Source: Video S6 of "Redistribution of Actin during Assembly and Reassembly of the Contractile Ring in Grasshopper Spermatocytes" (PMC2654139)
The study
The authors use micromanipulation and fluorescent labelling of living, dividing spermatocytes of the grasshopper Melanopus femurrubrum, in flattened primary culture under oil, to study how actin behaves during cytokinesis.

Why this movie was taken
To follow labelled actin filaments around the time of furrow induction. The cell was microinjected with trace amounts of two phalloidin conjugates: Alexa 488-phalloidin (green, actin filaments) and Qdot 655-phalloidin (red, photostable dots that bind sparsely along filaments as reference points; overlap looks yellow). Both cortical and cytoplasmic filaments can be labelled, and Qdots can clump. The spindle is not labelled; a pair of green bundles flanking it contains autofluorescent, microtubule-associated mitochondria, so not all green signal is actin. Single panel, 49 frames, fluorescence time-lapse. The focal plane, frame interval and total duration are not stated for this movie; the frames shown carry no clock or scale bar.

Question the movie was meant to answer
How are the labelled actin filaments and Qdot speckles distributed in the cell, and does this change over the recording?

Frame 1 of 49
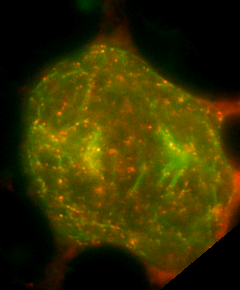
This is a grasshopper spermatocyte, a large meiotic cell flattened under oil, preparing to split in two. In animal cells generally, the anaphase spindle signals to the cortex, where RhoA activation promotes actin assembly and myosin II activity, and an equatorial band of filaments then contracts into a furrow. Filaments may assemble in place or be carried in from elsewhere. Trace Alexa 488-phalloidin marks the filaments, while sparse Qdot-phalloidin provides landmarks whose movements could reveal transport. Phalloidin also stabilises actin, hence the trace dose.

Two wedge-shaped bundles lie one on each side of the unlabelled spindle, so the spindle axis probably runs perpendicular to the line joining them and the equatorial cortex lies beyond each bundle; much of their signal may come from autofluorescent mitochondria on microtubules rather than actin. Actin is spread through much of the cell, with only a slight equatorial excess: the equatorial margin is about 1.2 times as bright as the polar margin. Fine filaments studded with Qdots line the periphery, and longer strands cross the cytoplasm, especially between the left bundle and its equatorial cortex and along the lower polar margin. Scattered Qdots and a few short fibres lie between the bundles.

Neither end of the equator is indented. The concavity on the lower side is polar, borders a rounded dark area and is probably imposed by a neighbour, so the cell is probably in anaphase, before or near furrow induction.

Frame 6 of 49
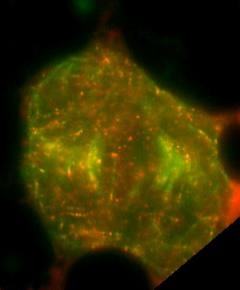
The cell is rearranging its actin network without yet gathering it at the equator. Above the left bundle, a long Qdot-studded strand disappears, while short rows of Qdots in the lower half become more nearly parallel to the division plane, across the spindle axis. Filaments are probably being turned and pulled by myosin or cortical flow, although turnover and drift through focus could also swap one strand for another. Individual Qdots cannot be followed securely between these frames, so this is not yet evidence of transport toward the equator.

The two flanking bundles keep roughly the same separation and the cell keeps its width at the equator, so neither the spindle midzone nor the cortex is narrowing yet. The right bundle's finger-like extensions become less distinct and the slanting fibre beside it fades, through reorganisation or defocus. Scattered Qdots persist between the bundles. The upper polar margin becomes flatter and more angular, but neither equatorial margin ingresses, so the cell still looks to be before visible furrowing.

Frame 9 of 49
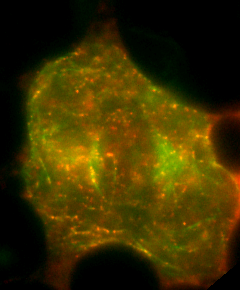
The cell begins to narrow at its equator, almost entirely on the side touching a rounded dark body. That margin moves inward, narrowing the cell there by about 5 per cent, and the right bundle moves with it, bringing the two bundles about a tenth closer. Small Qdot-bearing filaments now meet the contact, and the cortex there becomes slightly brighter relative to the poles. Early cortical contraction would explain this, but the dark body advances with the margin and could be pushing it, and a focus change at the start of the interval adds uncertainty.

Actin bundles also assemble or align along the lower polar cortex, far from the equator. Qdot-studded filaments run as long, nearly parallel strands below the left bundle, and another bundle follows the concave margin and sharpens over several frames, so it is more than focal flicker. The rounded body pressing there could align them mechanically. Straight filaments also lie near the left equatorial cortex and in the lower right cytoplasm, so actin remains widely distributed. A short fibre between the bundles, capped by a bright Qdot clump, stays nearly in place, arguing against wholesale flow through the cell centre. No distinct furrow tip is visible.

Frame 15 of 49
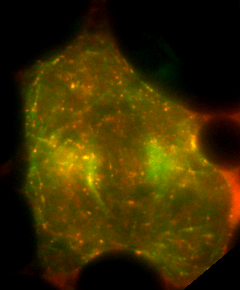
The cell is building actin at one end of its equator. Actin and Qdots accumulate steadily at the right equatorial cortex, where the cell abuts the rounded dark body, raising the label there to about 1.6 times that of the polar margin. Local assembly, transport or adhesion to that contact could cause this. The margin keeps moving inward, so the cell is now about a tenth narrower at the equator than at the start, and the two bundles again come roughly a tenth closer. The opposite equatorial margin has hardly moved and gains little label.

Polar actin is less persistent. The long Qdot-studded strands below the left bundle break up, and the bundle along the lower concave margin fades to scattered speckles; disassembly or loss from focus could each explain this. Short filaments remain in the lower right cytoplasm, fanning in similar directions, so strong actin is still present outside the equator.

The left bundle sends a thin tail obliquely into the lower half. It carries few Qdots, so it may be mitochondria lined up on microtubules rather than actin. The fibre between the bundles shortens and loses its Qdot cap. A label-free patch in the upper half is probably a separated chromosome mass, which fits a spindle axis perpendicular to the line joining the bundles.

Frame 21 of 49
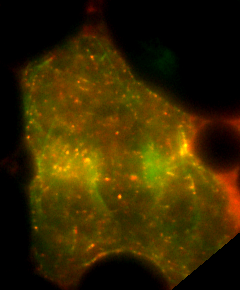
The cell now enriches actin at both ends of its equator and begins to furrow. The bundle facing the rounded dark body brightens over several frames and extends a short spike along the contact, taking that cortex to about twice the polar label. On the opposite side the label also climbs, and the margin dents inward beside another dark body. Pressure from that body could shape the dent, but it lies at the equator and gathers actin, so active furrowing is likely. The cell is about 16 per cent narrower at the equator than at the start, whereas its upper half has barely narrowed over this interval. The two bundles come about a tenth closer, so the spindle's flanks are being drawn or pushed together before sharp furrow tips form.

Recruitment and local assembly are both possible. A curved, Qdot-studded strand takes shape between the right bundle and the cortex below it. The lower-right fan vanishes within about one frame, so a focus shift or rapid rearrangement is likelier than gradual disassembly. Along the concave lower polar margin a thin Qdot-lined bundle returns, which makes focus loss more plausible for its earlier disappearance.

Between the bundles, a Qdot clump stays nearly fixed for several frames, again arguing against bulk flow there.

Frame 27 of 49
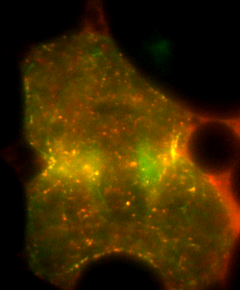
The cell is now furrowing clearly at both ends of its equator. On the left, the margin folds steadily into a sharp notch as Qdots and filaments gather at its tip and short strands angle in from either side. Opposite, the bright actin bundle moves inward and draws away from the dark body, so contraction rather than pressure from that body drives its movement here. The cell loses nearly a tenth of its equatorial width over this interval, and the cortex at the notch reaches about twice the polar label.

Myosin-driven contraction with cortical flow toward the equator would explain the convergence, although local assembly could add filaments. The Qdots above and below the equator show no clear average drift toward it, and single Qdots cannot be traced into the notch, so transport is not demonstrated. The neighbouring body may shape the left notch, but paired ingression with actin at both tips favours active furrowing. Actin also persists away from the equator: Qdots still line the lower polar margin, while the curved strand on the lower right briefly straightens and lengthens, then fades to a Qdot clump.

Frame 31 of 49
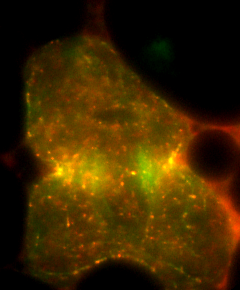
The cell is tightening its equator, mainly from the left. That furrow tip moves steadily toward the spindle, while scattered Qdots and short strands there draw into one compact, bright focus. Opposite, the elongated bundle shortens into a similar focus with little net ingression. Compaction at both tips fits myosin sliding filaments together in a contractile ring seen in cross-section. Added filaments could contribute too, since individual Qdots cannot be traced into either focus.

The inner edge of the left bundle shifts slightly toward the right one, as if ingression is pressing on the spindle. A Qdot clump beside the right bundle moves only with the whole cell's slight drift, so contraction is not sweeping the cell centre.

The label-free bar in the upper half, lying parallel to the furrow plane and across the proposed axis, is probably a chromosome mass. Qdot-lined actin persists along the lower polar margin, so equatorial gathering has not emptied that cortex.

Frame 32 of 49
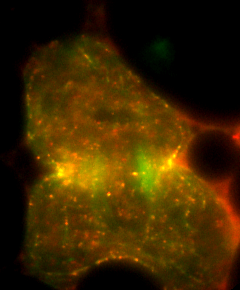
The equatorial cortex holds its contracted actin at both furrow tips, with little further ingression over this single frame. On the left, the compact focus persists while the Qdots and short strands just inside it blend into a more continuous patch. Ring filaments may be packing together there, although a slight focus change could also blur them. The right focus lies clear of the dark body, across a narrow cleft, with a Qdot-studded strand running back from it along the upper daughter's cortex; that tip is therefore not fixed to its neighbour.

The Qdot clump beside the right bundle barely moves, so the cell centre still shows no bulk flow. Away from the furrow, a short strand in the lower left cytoplasm now appears as a longer, thin line roughly parallel to the proposed spindle axis, and a short straight filament stands out near the upper pole. Such abrupt changes, like the bright Qdot clump newly visible below the left bundle, probably reflect structures tilting or moving into focus rather than assembly. Actin along the lower polar margin persists.

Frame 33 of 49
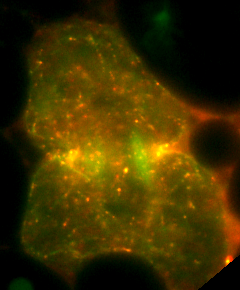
The cell has deepened its furrow from both sides. The two actin foci are about a fifth closer together, and the tapering cleft between the right focus and the dark body widens by about two fifths, continuing a separation that was already under way. The Qdot-studded strand along the upper cortex beside the right focus is no longer distinct, and the focus is broader, consistent with myosin drawing filaments into a shrinking ring.

The two bundles also move closer together by about a seventh, so the furrow is probably squeezing the spindle midzone. A thin, straight fibre now runs obliquely from the left tip into the lower half; it could be actin or mitochondria on microtubules. Qdots and filaments still line the lower polar margin.

The whole field shifts, rotates and changes focus and brightness here, suggesting repositioning and perhaps a longer gap, so neither ingression speed nor individual Qdot paths can be judged.

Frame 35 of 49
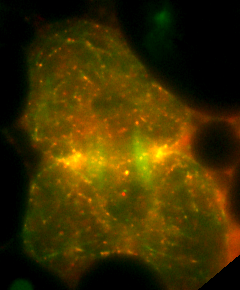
The cell continues constricting, more gently than at the last step: the two furrow foci move only slightly closer. The left focus draws its scattered Qdots and short strands into a denser wedge pointing at the left bundle, while the right one keeps its shape. Myosin is probably still compacting ring filaments as the ring shrinks, though local assembly could contribute.

The oblique fibre from the left tip persists, dimmer but still traceable as a thin line, and a row of Qdots beyond its end now points deeper into the lower half. A filament or cable running from the ring toward the pole would look like this, but its Qdots cannot be followed, so it could be entering the ring, leaving it or simply tilting into focus.

The bright Qdot clump beside the right bundle barely moves, but a smaller one poleward of it shifts slightly, so cytoplasmic motion there is local rather than a flow toward the furrow. Label-free zones lie on both sides of the furrow plane, probably the two separated chromosome masses, which supports the proposed spindle axis. Filaments persist along both polar cortices, so actin is still not confined to the ring.

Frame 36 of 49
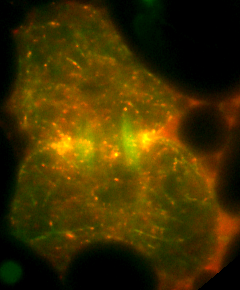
The cell holds its constricted ring over this interval, and the actin in it repacks more than it advances. After allowing for a whole-field shift, the two furrow foci are barely closer together. The left focus changes from a wedge to a rounder, broader patch that nearly meets the left bundle, while the right one stays dense and compact. Myosin may still be bunching ring filaments, but a focus change probably accompanies the shift, so the new outline is weak evidence.

More Qdots appear between the bundles, and the bright clump beside the right bundle lies slightly nearer the furrow plane. Ingression could be crowding the midzone, though speckles coming into focus would look similar.

Outside the ring, longer straight filaments stand out along the lower polar cortex, and thin Qdot-studded strands follow the lower daughter's cortex away from the right furrow. Their sudden clarity suggests refocusing rather than assembly, but it confirms that substantial actin remains outside the ring during constriction.

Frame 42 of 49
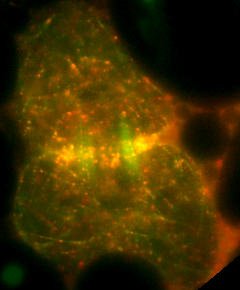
The cell is still narrowing its equator, now slowly: after allowing for field drift, the two furrow foci are roughly a tenth closer. The right one comes to abut and partly overlap its bundle, trailing an actin-rich band outward along the cleft. Myosin is probably still shortening the ring while filaments remain in the cortex behind the tip. The left focus turns grainier, with more distinct Qdots, so either its filaments are loosening or focus has changed.

Qdots now form an almost continuous row across the midzone, including both bundles at furrow level. The bright clump beside the right bundle broadens into a cluster. Compression between the advancing tips could crowd them, but ring cortex above or below entering focus fits too. A Qdot at the right bundle's upper end barely moves relative to it, arguing against bulk flow toward the equator.

Long filaments persist along the lower polar cortex, and the upper daughter keeps scattered strands, so constriction has not drained actin from the poles.

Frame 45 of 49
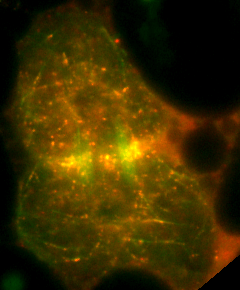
The cell is still constricting: after allowing for drift, the two furrow foci come roughly a tenth closer, and both now largely overlap the spindle-flanking bundles. The right focus shortens along the furrow and becomes rounder, while the left draws its grainy patch into a denser wedge against its bundle. That weakens my suggestion that its filaments were loosening and fits continued myosin-driven packing. The bundles themselves come little closer, so the ring seems to be closing onto the midzone faster than it compresses it.

The broad Qdot signal behind the right focus brightens, then dims, without resolved filaments. Similar haze fills other gaps beside the dark bodies, so the outer part of the trailing band I called actin-rich may lie outside the cortex. The Qdot cluster between the bundles keeps its central place.

Long filaments persist in the lower daughter, and thin strands stand out along the upper daughter's flanks, perhaps through refocusing. Polar actin still is not swept into the ring.

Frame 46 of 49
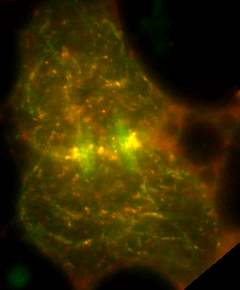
The cell narrows its ring again as the actin packs more tightly: the furrow foci are about a tenth closer than one frame earlier. The step coincides with a field shift, slight rotation and refocusing, so it may include a skipped interval or a different optical plane and cannot be read as a rate. The left focus loses its wedge, leaving a compact knot at the outer edge of its bundle with a thin Qdot-studded tail back toward the cleft. The right focus also condenses, and the haze behind it recedes, supporting the view that much of that haze was not ring actin. Myosin probably continues to bunch filaments, but refocusing could sharpen both foci.

The bundles nearly keep their separation, so the midzone is not measurably squeezed. Between them, the Qdot cluster resolves into a bright clump nearer the left bundle and a tail toward the right; local rearrangement or refocusing fits better than inflow.

Many more filaments are distinct in both daughters, especially crossing the lower one and following the upper flanks. Their simultaneous appearance favours refocusing over assembly, but shows extensive actin outside the ring.

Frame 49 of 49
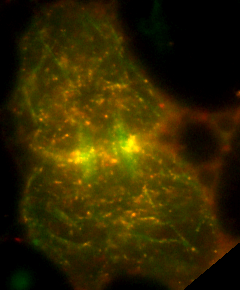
The cell holds a deeply constricted but still open division plane, and its ring advances little over these last frames. The left focus spreads inward across its bundle, losing the compact knot, while the right one stays dense and nearly fixed. The earlier knot therefore probably owed more to focus or local rearrangement than to lasting tighter packing. The bundles keep their separation, so midzone compression has paused.

Between them, the bright Qdot clump nearest the left bundle vanishes abruptly, leaving a looser cluster; dispersal or defocus fits. A Qdot in the upper daughter, just poleward of the midzone, moves only slightly more than the field drifts, so any flow toward the furrow there is slow.

An actin band links the left focus to the upper daughter's cortex along the cleft. Forked and long straight filaments persist in the lower daughter, and thin strands line the upper flanks. Overall, actin goes from widespread to strongly concentrated at both furrow tips without emptying the poles. Myosin-driven contraction probably gathers it, but transport versus assembly remains unresolved, and separation is not seen.

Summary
The spermatocyte divides by concentrating actin at its equator, where myosin probably contracts it into a ring seen in cross-section. The two bundles flank the spindle, so the equator lies along the line joining them. At frame 1 filaments and Qdots are widespread, with equatorial cortex only about 1.2 times as bright as polar cortex. Narrowing starts early and on one side: from about frame 7 the equatorial margin beside a rounded dark body moves inward, and actin builds up there (about 1.6 times polar by frame 15, twofold by frame 21). The opposite equatorial margin follows from about frame 16 and is about twofold enriched by frame 27.

Sharp furrowing on both sides is clear by frame 27, when the cell has lost nearly a quarter of its equatorial width, and compact foci mark both tips by frames 31–32. The foci then come from about 110 to 54 pixels apart, halving their distance by frame 49, with steps at frames 33 and 46 that coincide with field shifts and refocusing. By the end both foci overlap the bundles, but the daughters remain connected. Filaments persist along the polar cortex. With no frame interval, I cannot give rates.

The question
The movie answers this partly. The distribution clearly changes: actin and Qdots go from widespread (frame 1), to enriched at one end of the equator (frames 9–15), then both ends (frames 21–27), to dense foci at both furrow tips (frames 31–49). The redistribution is incomplete, since Qdot-lined filaments remain along the lower polar cortex at frames 32 and 42, and long filaments cross the lower daughter at frame 49. The origin of the equatorial actin is not resolved. No Qdot could be followed into the furrow, and Qdots averaged over regions above and below it show no consistent convergence, although a difference of one pixel per frame (about 0.5 per cent of the cell's width) would be near the limit of detection. That does not exclude movement of a few cortical filaments, which other recordings in this study are captioned as showing, both into and out of the ring. Transport and local assembly both remain possible. Refocusing and field shifts make many single-filament changes uncertain, and some bundle signal is mitochondrial.

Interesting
1. The flanking bundles approach to about half their initial separation, nearly all of it by frame 33, then hold while the foci keep closing. By frame 21 they are already a quarter closer, and almost all of that is the right bundle moving with the right margin. Cortex and spindle flank may be mechanically coupled, or the midzone may compact by itself. Moderately sure, since focus affects bundle shape. Test: label microtubules and inhibit myosin.

2. Equatorial actin and inward movement both begin beside the dark body. The body advances with the margin at first, then the actin bundle draws away from it, gradually from about frame 14 and in a larger step at frame 33. The contact may push or stimulate that cortex early, but does not hold it back. This is tentative, from one cell. Test: move or remove the neighbouring body by micromanipulation and compare both furrow tips.

3. Polar filaments survive deep constriction, although in cultured cells polar actin is reduced by astral microtubules (PMC8065111). They may be a separate, stable population supporting daughter shape, or phalloidin may have stabilised them. Their persistence is fairly certain, their function a guess. Test: compare with a non-stabilising actin probe, photobleach polar and ring actin, and track Qdots through focal stacks.

